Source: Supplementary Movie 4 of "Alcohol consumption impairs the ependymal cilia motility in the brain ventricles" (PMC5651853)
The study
The authors film motile cilia on ependymal cells lining the brain ventricles of mice and rats, sort them into three types (I, II, III) by beating frequency and beating angle, and test what ethanol does to their beating, in brain slices and in animals dosed by mouth.

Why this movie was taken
It belongs to the ex vivo ethanol test. A fresh sagittal brain slice from a wild-type C57BL/6 mouse was kept in culture medium at 37 °C and exposed to 0.25% ethanol (5 min in the methods). Type I cilia of the lateral ventricle are filmed. Single panel, label-free differential interference contrast, 60x oil objective; no fluorescent marker, grey levels only. Stated rate 200 frames per second (5 ms exposure), so 200 frames would be about 1 s. The printed clock runs 00:00 to 03:19, which does not fit that rate if read as minutes and seconds and may just count frames. No scale bar. No untreated comparison in this file.

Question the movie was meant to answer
How do type I ependymal cilia beat after exposure to ethanol?

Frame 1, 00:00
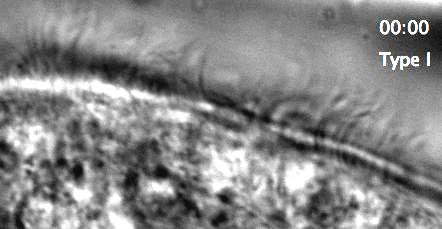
Ependymal cells form a single epithelial sheet between the brain tissue and the fluid-filled lateral ventricle, and each carries a tuft of motile cilia on its apical face. The cut edge of the slice shows this arrangement: granular tissue lies below a smooth, gently curved apical border, and cilia project from that border into the medium that now replaces cerebrospinal fluid. From other work, each cilium has a 9+2 axoneme, in which ATP-driven dyneins slide neighbouring microtubule doublets and turn that sliding into bends. Aligned basal bodies give the tuft a shared stroke direction, so that it moves fluid along the wall.

The experiment asks whether ethanol, already in the medium, alters this motor cycle. In airway cilia, brief ethanol exposure can speed beating through nitric oxide and cyclic nucleotide signalling; whether ependymal cilia use the same route cannot be read from this movie.

The cilia are still attached and hold different postures. Some in the dense tuft stand nearly upright, one beside it rises in a shallow curve, and farther along the border another arches over toward the cell surface. These shapes probably represent different phases of the beat, but one frame cannot prove motion or give a frequency, and there is no untreated slice for comparison.

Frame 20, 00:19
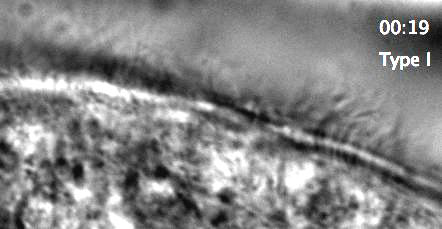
The ependymal cilia are beating: their shafts change posture within a few clock counts while the apical border and the tissue beneath stay fixed, so slice drift cannot explain the movement. This supports the earlier reading of the different postures as beat phases.

The shallow-curved cilium and the arched one farther along lose those shapes by 00:03. At the edge of the dense tuft, a long shaft lies nearly parallel to the surface at 00:03, and one rises and hooks over at 00:06. More upright shafts stand there from 00:10 to 00:16, then fade by 00:19. These may be different cilia, so the sequence is not one traced stroke. The hook probably reflects dynein-driven sliding concentrated on one side of the axoneme.

The clock advances once per frame, so this span is about 95 ms at the stated rate. Dyneins are evidently still working in 0.25% ethanol; whether beating is slowed or sped up needs an untreated comparison.

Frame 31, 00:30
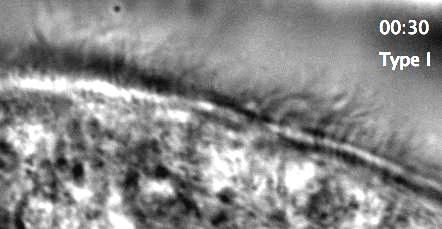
The beating ependymal cilia are now accompanied by movement in the fluid they work on. A small particle above the dense tuft comes into focus by 00:26 and travels along the wall toward the sparser stretch, covering similar distances from 00:26 to 00:28 and from 00:28 to 00:30. It is probably the blurred body already present at 00:19. Such one-way travel is too regular for Brownian jitter and fits flow driven by tufts sharing a stroke direction, although bath currents could contribute, and one particle cannot separate the two.

In the dense tuft, separate upright shafts at 00:21 blur together by 00:23, then return at 00:25 and 00:29; a leaning tip rises above the fringe at 00:30, as one did at 00:22. Between the tuft and the sparser stretch, cilia arch over the membrane at 00:22, 00:26, 00:28 and 00:30 and lose the arch at 00:27 and 00:29. Neighbouring cilia therefore keep different phases and perhaps different rhythms. The tuft's four-count repeat would be about 50 Hz at the stated rate, but no single cilium is traced, so ethanol's effect on frequency remains open.

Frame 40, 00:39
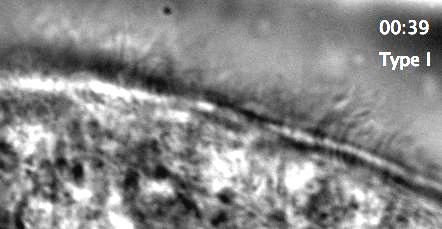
The ependymal cilia keep cycling out of step with one another, and the fluid keeps moving along the wall. Between the dense tuft and the sparser stretch, cilia arch over the apical membrane at 00:30, 00:32, 00:34, 00:36 and 00:38 and lose the arch at the counts between, so this patch returns to a low posture every second count. These low shapes probably belong to recovery strokes: at this scale viscosity dominates, so a cilium returning bent near the wall drags back less fluid than an extended one pushes forward. In the dense tuft, upright shafts at 00:33 and 00:37 are each followed by a leaning one, at 00:34 and 00:38, a slower four-count repeat.

The particle continues the same way, but nearly stalls from 00:32 to 00:33 before advancing again, so the earlier "regular" travel was overstated. Pulsed ciliary pumping could cause this. Two counts per beat would be 100 Hz at the stated rate, the sampling limit, so the faster patch cannot be timed; four counts would be about 50 Hz.

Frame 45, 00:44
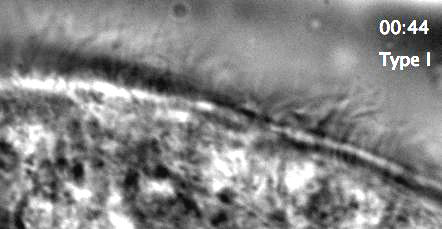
The ependymal cilia between the dense tuft and the sparser stretch alternate between low and raised postures, consistent with repeated strokes. They curve close to the membrane at 00:40 and 00:42, rise as separate leaning shafts at 00:43, then lie swept over toward the sparser stretch at 00:44. That last change follows the particle's direction of travel and is probably an effective stroke, so the low shapes I assigned to recovery could equally be ends of power strokes.

The fluid's motion now looks pulsed: the tracked particle and a second body farther along both stall from 00:42 to 00:43, while cilia rise, and move on by 00:44. A shared pause favours pulsed flow over a quirk of one particle, but the low-to-raised change from 00:40 to 00:41 brings no such stall.

This patch has kept returning every two counts, which would be 100 Hz at the stated rate. In a high-speed survey of mouse airway and ependymal cilia the fastest beat was 52 Hz (PMC9178357), and the repeat sits at the sampling limit, so either the beat is unusually fast or each count lasts longer than 5 ms. Ethanol's effect stays unresolved.

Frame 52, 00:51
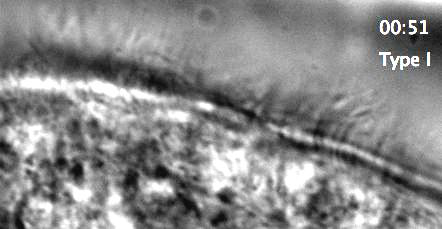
The ependymal cilia now show two rhythms side by side. At the end of the dense tuft away from the sparser stretch, a low, tilted dark shape near the membrane at 00:45 is followed by upright shafts at 00:46 and one leaning back against the flow at 00:47; the same order returns at 00:49, 00:50 and 00:51. Four counts per beat would be about 50 Hz at the stated rate. Between the tuft and the sparser stretch, cilia lie low at 00:44, 00:46 and 00:48 and stand more raised at 00:45, 00:47 and 00:49, so they keep to two counts. Patches of one ependymal sheet therefore differ in rhythm, although two repeats of a tuft are not one traced cilium.

The particle barely moves from 00:44 to 00:45 and from 00:48 to 00:49, and advances between. Pauses four counts apart match the dense tuft rather than the faster patch, which supports pulsed pumping by the tuft, though earlier stalls were less regular. Dyneins therefore still drive rapid beating in ethanol, but only an untreated slice could show whether it has slowed.

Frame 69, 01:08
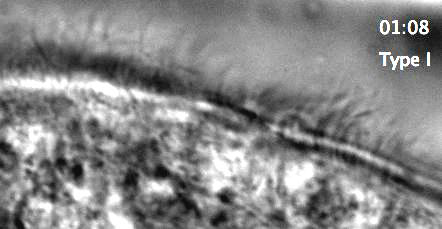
The ependymal cilia of the dense tuft keep the steady four-count rhythm suggested earlier. At its end away from the sparser stretch, shafts lie low and bent near the membrane at 00:53, 00:57, 01:01 and 01:05 and stand steeper at 00:54, 00:58 and 01:02. Four counts per beat is about 50 Hz at the stated rate, and the low posture at every fourth count argues against a beat half as fast. The patch between the tuft and the sparser stretch shows its two-count arch only faintly until 01:06 and 01:08, when a clear loop lies over the membrane, missing at 01:07.

At 01:08 a long, nearly straight shaft in the tuft leans against the particle's direction of travel. It is probably cocked at the start of an effective stroke, having unrolled from the wall during recovery, although it cannot be traced back as one cilium.

Transport continues along the wall past the sparser stretch. No slowdown or arrest appears over these 85 ms in ethanol, but the rate before exposure is unknown.

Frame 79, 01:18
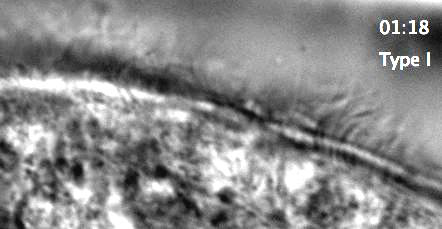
The ependymal cilia keep driving a pulsed flow, and the fluid near the wall may briefly reverse. A dark body over the ventricular wall hardly moves from 01:15 to 01:16, while a small bright one seems to slip back slightly; both advance by 01:18. Two separate bodies pausing together favours a shared fluid pulse. At this scale inertia is negligible, so flow should pause or reverse when recovery strokes outweigh effective ones, although a focus change could mimic the small backward step.

The straight shaft at 01:08 has left its posture by 01:10. Between the tuft and the sparser stretch, the loop near the membrane is present at 01:08, 01:10, 01:12 and 01:14, becomes a low, short band at 01:16 and 01:18, and is lost or flattened at the odd counts between, so the two-count rhythm has returned clearly. At the tuft's end nearest this gap, shafts stand at 01:13 and 01:15 and are lost by 01:16.

The tuft's rhythm of about 50 Hz remains provisional because it rests on the stated rate. Beating clearly persists in ethanol.

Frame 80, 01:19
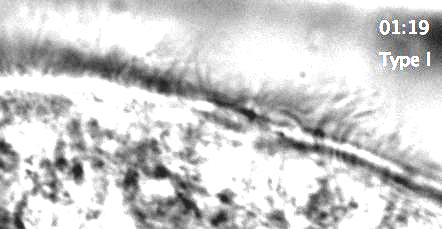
The ependymal cilia keep cycling, with the gap between the dense tuft and the sparser stretch changing most. The cilia there stay near the apical membrane, but the short low band of 01:18 gives way to a longer dark curve. The abrupt brightening of tissue and medium alike is probably an exposure or display change, not an ethanol response, and it may exaggerate this difference.

A count in which the cilia would be expected to rise thus leaves them low, so the rise is either small or differently shaped this time. Such a bend near the wall would suit recovery or the end of an effective stroke, but its base is unclear. Upright shafts also show at the dense tuft's end nearest the gap, as they did at 01:13 and 01:15, but they have not been followed count by count, so no rate can be read from them. Cilia in the sparser stretch stay swept over much as before.

Bodies in the fluid cannot be matched confidently across the change, so this step says nothing about flow. If the recording was cut here, repeats spanning it cannot be timed either.

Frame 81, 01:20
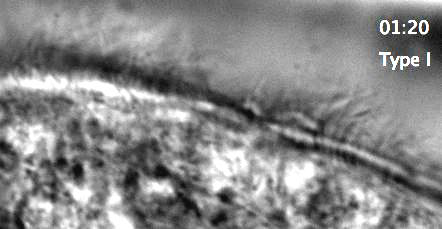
The ependymal cilia change posture even within this single count, about 5 ms at the stated rate. The upright shafts at the dense tuft's end nearest the gap are no longer distinct, while a faint, slender shaft leans out from the border just beyond it; the drop in brightness could also hide thin shafts. Between the tuft and the sparser stretch, cilia still lie over the apical membrane, but the long dark curve of 01:19 has become a shorter, bright-edged band like the one at 01:18. That fits the two-count alternation carrying on between two low shapes. The swept cilia farther along barely change.

Tissue and medium darken together while the epithelium stays in register, so the brightening at 01:19 was a brief recording or display artefact. The return of the 01:18 shape on schedule weakens my suggestion of a cut, without proving continuous timing. A faint body lies slightly back along the wall from the one at 01:19, but the match is too uncertain to claim reverse flow. Ethanol's effect remains unresolved.

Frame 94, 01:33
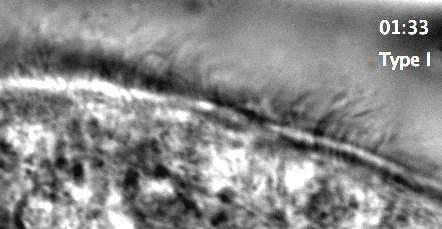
The ependymal cilia in the gap between the dense tuft and the sparser stretch alternate on every count. A bright-edged curve lies over the apical membrane at 01:22, 01:24, 01:26, 01:28, 01:30 and 01:32, is flattened or lost at the odd counts between, and by 01:33 several separate cilia stand leaning there. A posture that returns every two counts would mean 100 Hz at the stated rate, which is the sampling limit, so the patch is fast but its true frequency cannot be read.

Not every cilium joins in. Above the dense tuft a hooked cilium comes into view by 01:30 and still holds its hook at 01:33, while the gap cilia fold and rise around it. It is probably stalled, tangled or much slower than its neighbours; nothing ties this to ethanol. The tuft beneath it keeps changing posture.

A dark particle advances along the wall from 01:22 to 01:24, so net transport continues through these strokes.

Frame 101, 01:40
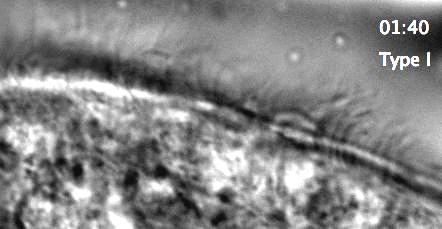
The ependymal cilia in the gap between the dense tuft and the sparser stretch keep cycling fast: a low arch lies over the apical membrane at 01:34, 01:36, 01:38 and 01:40, but is missing at 01:33, 01:35, 01:37 and 01:39. A two-count repeat would mean 100 Hz at the stated rate. That is the sampling limit, so true frequency cannot be read; the clock may also not advance 5 ms per count. By contrast, the hooked cilium above the dense tuft keeps nearly the same shape at odd and even counts through 01:40, about 35 ms since 01:33, so it is paused or far slower than its neighbours.

Fluid moves with the arch. A small body advances less and shifts away from the wall as the arch disappears (01:34 to 01:35), then goes farther as it returns (01:36); another does the same from 01:38 to 01:40. The arch therefore probably marks the end of an effective stroke, not the recovery I favoured. Vigorous pumping persists in ethanol, but without a baseline its effect remains open.

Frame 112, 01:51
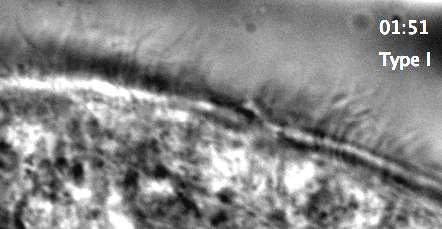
The ependymal cilia in the gap between the dense tuft and the sparser stretch still alternate between two phases. The low arch lies over the apical membrane at 01:40, 01:42, 01:44, 01:46, 01:48 and 01:50 and is lost or reshaped at every odd count between, so two-count cycling continues without a break. The arch loses its smooth outline by 01:44, so the cilia do not return to exactly one posture.

As the arch disappears, a slender shaft stands at the dense tuft's end nearest the gap at 01:49, and a curved one leans toward the sparser stretch at 01:51. They are probably extended phases of the beat.

A dark body in the fluid beyond the gap steps forward as the arch forms at 01:44, 01:46 and 01:48, about three times as far as in the steps to 01:45 and 01:47, when it is lost. This again suggests pulsed pumping, with the arch at the end of an effective stroke, although one body is a small sample. Pumping persists in ethanol, but this patch's frequency remains unreadable at the sampling limit.

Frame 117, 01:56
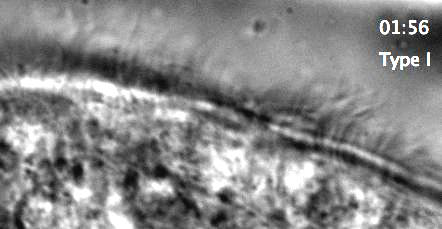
The ependymal cilia in the gap between the dense tuft and the sparser stretch keep swinging between low and raised postures on every count. They stand raised at 01:51, fold into a low bundle over the apical membrane at 01:52, lift at 01:53, lie low again at 01:54, partly lift at 01:55 and are low at 01:56.

The raised posture differs each time: a leaning shaft at 01:51, a bend closer to the wall at 01:53, and an only partly lifted group at 01:55. The low phase returns on time, so these differences probably come from strokes that vary in shape or from different cilia of the group being in focus, rather than from a drifting rhythm.

The link I drew between the arch and fluid pulses weakens: a dark body upstream of the gap advances along the wall whether the cilia rise or fold, and its shifts toward or away from the wall match neither consistently. Other tufts nearby may dominate the flow at its position. Active axonemal bending persists in ethanol, but near the sampling limit this patch's frequency cannot be read.

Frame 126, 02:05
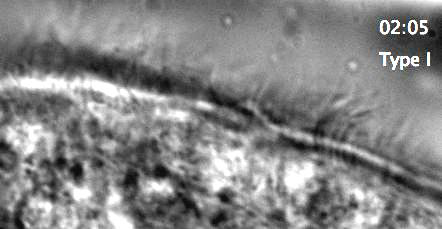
The ependymal cilia in the gap keep returning to a low loop over the apical membrane, seen at 01:58, 02:00, 02:02 and 02:04 and missing at 01:57, 01:59, 02:01, 02:03 and 02:05. A beat noticeably longer or shorter than two counts should have drifted out of step by now, so irregular strokes better explain the varied raised postures. Such close locking to the camera is surprising for cilia. A playback fault that alternates whole frames would affect the entire field, yet the dense tuft keeps a slower, four-count repeat, with steep or leaning shafts at 01:59, 02:03 and 02:07's approach not yet reached; an error in the length of a count remains possible, so 100 Hz should not be taken as their rate.

At the dense tuft's end nearest the gap, slender shafts stand at 02:04 and one still leans there at 02:05 although the loop has gone, so neighbouring cilia are not all in phase.

A dark body drifts onward throughout, more slowly from 02:00 to 02:04, showing continued net transport without a clear pulse per loop. Beating persists in ethanol, with no sign that the field has stopped.

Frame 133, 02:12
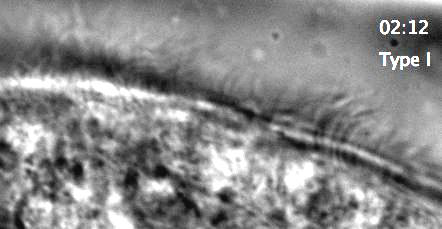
The ependymal cilia beyond the sparser stretch also beat, but they do not share the gap's alternation. They stand as leaning shafts at 02:05, 02:07, 02:10 and 02:11 and lie lower or less distinct at 02:06, 02:08 and 02:12, so raised postures fall on odd and even counts alike. In the gap the low loop shows at 02:06, 02:08, 02:10 and 02:12 and is missing at 02:07, 02:09 and 02:11. Active beating is therefore not confined to one patch, yet each patch keeps its own rhythm. An odd-even fault of playback should have marked both patches, so the gap's rhythm probably belongs to its cilia.

Between these groups, several swept-over cilia keep almost one posture and change only slightly from count to count. They may be beating with small amplitude, tangled or partly stalled, and nothing ties this to ethanol.

Two small bodies travel farther along the wall as the gap cilia fold (02:05 to 02:06, 02:07 to 02:08) than as they rise between. This partly restores the link between folding and the effective stroke that I weakened at 01:56.

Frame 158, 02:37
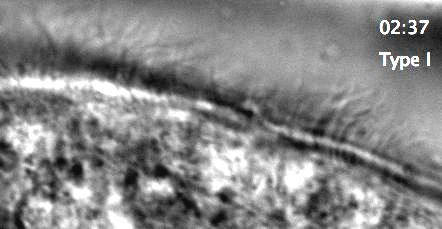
The ependymal cilia in the gap still follow the clock's odd-even alternation. Their low loop or streak lies over the apical membrane at even counts throughout, clearly at 02:12, 02:16 and 02:20, more weakly at 02:24, and again at 02:32 and 02:34; it is absent at 02:29, 02:33 and 02:37. The folded posture has become less sharply looped, but its return on time shows that the stroke, not the rhythm, is what varies. The loopless posture varies too, with a hooked shaft standing at 02:29 that is lost by 02:33.

The swept-over cilia beyond keep nearly one shape at both odd and even counts, which favours small strokes, a pause or a tangle, without implicating ethanol.

Over the dense tuft, a long cilium arches out by 02:27, holds that arch at 02:29, 02:31 and 02:33, and is no longer distinct by 02:37. It changes little over about 30 ms at the stated rate while its neighbours beat, so it too is paused or slow. A small dark body drifts along the wall from 02:25 to 02:33, so net transport probably continues.

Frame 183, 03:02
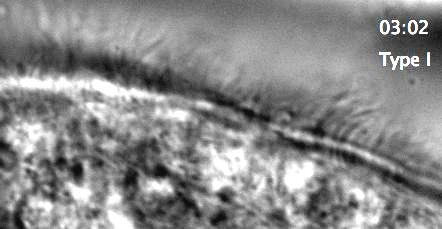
The ependymal cilia in the gap keep bending on the same odd-even rhythm, although their low posture is less sharply formed. Low streaks or a small bright bend lie over the apical membrane at 02:38, 02:40, 02:46, 02:48 and 02:52, are faint around 02:54 and 02:56, and sharpen again at 03:00 and into a small curl at 03:02; the odd counts between, including 02:37, 02:41 and 02:45, lack them. The folded stroke has therefore lost definition without its timing slipping, perhaps because fewer cilia fold together or the group has moved slightly out of focus.

The dense tuft still changes phase: upright shafts fringe it at 02:50, and a long, slender shaft, steep at 03:00, leans progressively farther along the flow by 03:02. That sweep is slow enough to follow over three counts, unlike the gap's. The swept-over cilia farther along keep their direction, but their tips and spacing shift, so they are probably beating with small amplitude rather than fully paused.

A dark speck just above the tuft advances only slightly from 02:58 to 03:02, as expected where drag from the wall and back-and-forth strokes limit net flow. Beating persists in ethanol.

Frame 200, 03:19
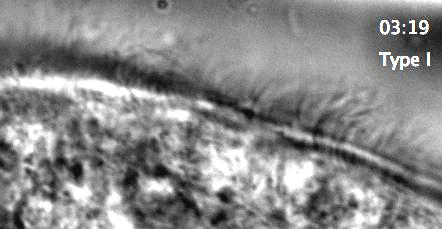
The ependymal cilia in the gap keep alternating between low and raised phases. Low bends or streaks lie over the apical membrane at 03:02, 03:04, 03:06, 03:08, 03:10, 03:12 and 03:16, while the cilia look more raised at 03:05, 03:07 and 03:13, and by 03:19 several lean out as curved shafts. The two-count repeat has thus lasted the whole recording, about 100 beats if each repeat is one beat, although at the sampling limit this is not a secure frequency.

The dense tuft differs. Its end away from the gap has kept its four-count repeat throughout, about 49 Hz at the stated rate. Nearer the gap, long curved shafts rise at 03:08, 03:11 and 03:16, and this part of the tuft has repeated roughly every three counts, about 69 Hz. Neighbouring stretches of one ependymal sheet therefore beat at different rates.

A dark body well beyond the ciliary tips advances along the wall from 03:13 to 03:19, so net transport persists there. Dyneins therefore drive bending to the end of this recording in 0.25% ethanol; the movie shows no arrest of the field, but without an untreated baseline cannot reveal slowing.

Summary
Ependymal cells line the ventricle, and their motile cilia move fluid along the wall. From other work, dynein-driven microtubule sliding bends each cilium, and aligned basal bodies give neighbours a shared stroke direction.

The clock advances once per frame, so 00:00 to 03:19 spans about 1 s at the stated rate. Cilia beat from the first counts to the last, and the rhythm differed along the sheet. The dense tuft's end away from the sparser stretch repeated every four counts (about 49 Hz at the stated rate), with a low, then upright, then back-leaning posture (00:45 to 00:51). Its end nearer the gap repeated about every three counts (about 69 Hz). In the gap, cilia folded low over the apical membrane on even counts and rose on odd ones throughout, with sharper folds around 01:20 to 02:10 and fainter ones around 00:50 to 01:05 and 02:50 to 02:56. Cilia beyond the sparser stretch had a weaker, broader rhythm near 33 to 38 Hz.

Swept-over cilia in the sparser stretch moved little. Particles travelled along the wall from the dense tuft toward the sparser stretch, in uneven steps, although bath currents could contribute. The epithelial border stayed fixed, so the movement belongs to the cilia. The brightness jump at 01:19 was a one-frame recording or display artefact.

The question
The movie answers partly. In 0.25% ethanol, cilia labelled type I keep beating to 03:19, at patch-specific rates of about 49 Hz, 69 Hz and near the 100 Hz sampling limit, and particles still move along the wall (02:25 to 02:33, 03:13 to 03:19).

Whether ethanol slows, speeds or narrows the beat is not answered by this file: it has no untreated or pre-exposure recording of the same cells. The study places type I at 60 Hz or more and reports that their beating decreased after ethanol. The 49 Hz patch lies below that floor, which would fit slowing, but its faster neighbours do not, and natural variety between cells would look the same. The study's untreated mouse type I movie is less steady and gave no comparably clear patch rates, so it cannot serve as a matched baseline. In rat fourth-ventricle slices, 0.1 to 1% ethanol did not significantly change ependymal beat frequency (PMC3626944). One second also cannot show a gradual effect.

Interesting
Alternate-count posture. The gap cilia kept the same odd-even order throughout (for example 00:30 to 00:38, 01:21 to 01:32, 01:57 to 02:05). Whole-frame resampling is unlikely, because tufts in the same frames keep three- and four-count rhythms. Literal 100 Hz is doubtful: a 5 ms exposure would blur half a cycle, yet distinct shapes appear, and a high-speed survey of mouse airway and ependymal cilia found at most 52 Hz (PMC9178357). If each count really lasted 10 ms, every rate here would halve. The pattern is sure, its absolute rate is not. Test with original timestamps and filming at 500 to 1,000 frames per second.

Unequal neighbours. Patches beat at different rates, swept-over cilia barely move, and single cilia over the dense tuft held a hook or arch while others beat (01:32 to 01:41, 02:27 to 02:34). Cells may differ in their beat, or slicing or ethanol may have slowed some. The rate differences are fairly sure, the cause is not. Test by tracing the same cilia before, during and after ethanol, with viability staining.

Pulsed flow. Particle steps carry a weak component near 49 Hz, the dense tuft's rate, with pauses four counts apart (00:44 to 00:49). Near the gap some steps followed its folding instead (01:43 to 01:48), while an upstream body did not (01:51 to 01:56). Each patch may drive its own pulse. Confidence is low to moderate. Test with tracer beads at several heights, correlated with local ciliary phase, in still medium.

